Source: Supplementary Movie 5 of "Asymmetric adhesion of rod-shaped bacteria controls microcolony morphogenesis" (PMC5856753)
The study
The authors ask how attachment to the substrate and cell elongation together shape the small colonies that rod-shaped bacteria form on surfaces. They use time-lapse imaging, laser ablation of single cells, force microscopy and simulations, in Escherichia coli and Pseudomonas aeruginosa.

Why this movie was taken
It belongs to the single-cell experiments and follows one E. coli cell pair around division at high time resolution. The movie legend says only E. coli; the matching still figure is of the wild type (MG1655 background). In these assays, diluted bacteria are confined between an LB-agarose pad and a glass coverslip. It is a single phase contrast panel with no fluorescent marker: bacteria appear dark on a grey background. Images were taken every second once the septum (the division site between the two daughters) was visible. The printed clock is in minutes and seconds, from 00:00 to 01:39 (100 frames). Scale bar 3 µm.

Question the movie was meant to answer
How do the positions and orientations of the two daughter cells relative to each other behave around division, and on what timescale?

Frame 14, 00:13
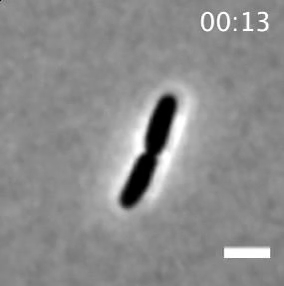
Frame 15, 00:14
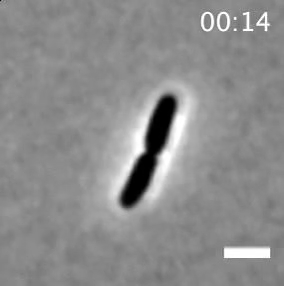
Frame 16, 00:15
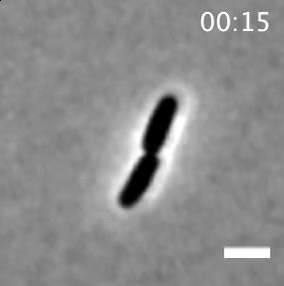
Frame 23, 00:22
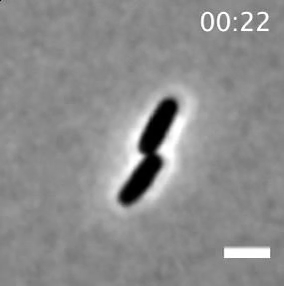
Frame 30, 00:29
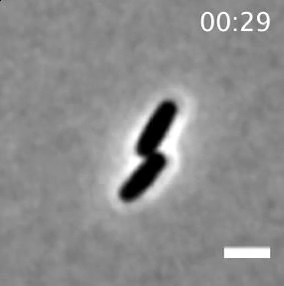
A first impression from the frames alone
The second surge and its sudden end may be set by pole geometry, not by new bond breakage. Seen: sliding slows by 00:19, roughly doubles in pace, then drops to less than a third after 00:26, about when the lateral offset approaches one cell width and the poles begin to lie alongside. The pair also shortens by a few tenths of a micrometre while the poles stay in apparent contact. Established: for two rounded ends pressed together along their axes, the sideways part of the force grows as the ends move off centre, and the ends must approach axially as they roll past each other. Inference: one steady inward load could give both the acceleration and the abrupt slowing. The notes attribute the renewed pace to failing bonds, so this is a simpler competing reading.

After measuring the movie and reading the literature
Sister bacteria roll round each other in bursts
In one pair of newly divided E. coli filmed every second, the sisters rolled round each other's ends along a path fixed by their shape, in three bursts whose timing a single steady push with simple drag does not explain and whose cause is untested.

Two daughter E. coli between glass and agarose jump out of line, slow, speed up again and nearly stop. Do the second surge and its end follow from rounded ends rolling past each other under one steady push?

Limits first. Only this pair was filmed every second, so whether surges fall at set contact angles in other pairs cannot be tested. And one test went against my earlier reading: a steady push plus resistance once the flanks meet fits surge 2 better (0.52 deg) than a push that is spent (0.80 deg). The mechanism of the stop is open.

Seen in 1 of 1 pair: sliding falls from 0.337 to 0.050 um/s, rises to about 0.125 with a dip between, and drops to 0.021 by frame 29; noise is about 0.005. Three grey thresholds agree. The pair shortens by 0.63 um over frames 20-32, with both old poles moving inward.

The geometric half of the idea stands. Pole-centre distance stays at 1.165 +/- 0.013 um while axial separation changes by 1.16 um. Its match to the two radii is weaker evidence, since the fitted radii shift with threshold (1.02-1.155 um). Five of five other pairs end about one cell width apart, but only four were caught while rolling, in one to three frames each, one of them poorly fitted. One is the delta-4adh adhesin mutant, so the path does not need those adhesins.

The bare steady-load half fails: caps plus viscous drag give no stop (3.6 deg). Pole leverage does improve a spent load (0.80 against 2.26 deg without it), so geometry may shape the surge. A timed release without leverage does nearly as well (1.0 deg) and gets the slow start. One surge cannot choose among these.

Two of the three bursts obey neither geometric version. The first is fastest when the poles are nearly in line, where leverage is least. The third, missed by the first reader, is at 84-92 degrees, mostly in the lower cell: a surge at an unrelated offset, as the stated refuter asked, but in the same pair. A Movie 3 pair took 2 min from 14 to 28 degrees, crossed here in a few seconds. Release at a link or old pole is inference; no link is visible.

The paper reports tension, buckling and fast-then-slow approach, and its model has contact, drag and breakable links. The measured path and bursts are what is added. Several pairs at 1 s or faster, wild type and adhesion mutant, would show whether bursts cluster by angle.

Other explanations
1. Steady push plus caps alone: below 0.05. Fails the stop; burst 1 is fastest at 2-18 deg where leverage is least; burst 3 is at 84-92 deg where leverage hardly changes.
2. Steady push plus caps plus resistance once flanks meet: about 0.3. For: best fit (0.52 deg, AIC -142, four parameters). Against: the resistance law was chosen by me with no independent evidence; it misses the dip and burst 3 passes 84-92 deg.
3. Timed release of a link, no pole leverage: about 0.25 for surge 2. For: fits to 1.0 deg (AIC -122), gets the slow start (0.057, 0.046); upper cell peaks at frames 23-25, lower at 25-27. Against: worse fit than 2 or the spring; no link visible.
4. Tether holding pole centres apart instead of cap contact: about 0.15. The fitted two-radius sum moves from 1.02 to 1.155 um with threshold, so its match to 1.165 is weak evidence. Other pairs keep lateral offset, not centre distance, once abreast, which favours contact.
5. Artefact: below 0.03.

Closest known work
Nearest: PMC5856753, the source (passages and figures opened). Same movie, inward tension and buckling, and a model with contact, drag and breakable links. Left as new: the measured contact path, three bursts, and the failure of bare steady load, in one pair.
PMC2818839 (passages opened): E. coli daughters slide side by side on agar (95%) but rarely on hyaluronic acid gel. Same outcome; pattern counts, no second-scale kinematics in the passages read.
PMC4999543 (passages opened): millisecond daughter separation by rupture in some bacteria, gradual in E. coli. Bears only on the first jump.
Seven searches returned no paper on cap rolling or contact-angle pacing; that covers only this collection.

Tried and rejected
Bare steady load and pinned old poles: rejected. Spring without pole leverage: worse (2.26 deg). Other thresholds and free radius: speeds and distance hold, but the radius itself does not, so the 'equals two radii' argument is weakened. Earlier claim that any steady push is excluded: withdrawn. Red pair, Movie 3 frame 19: misfit, discarded. Orange pair, Movie 3: poor fit, kept only as weak support.

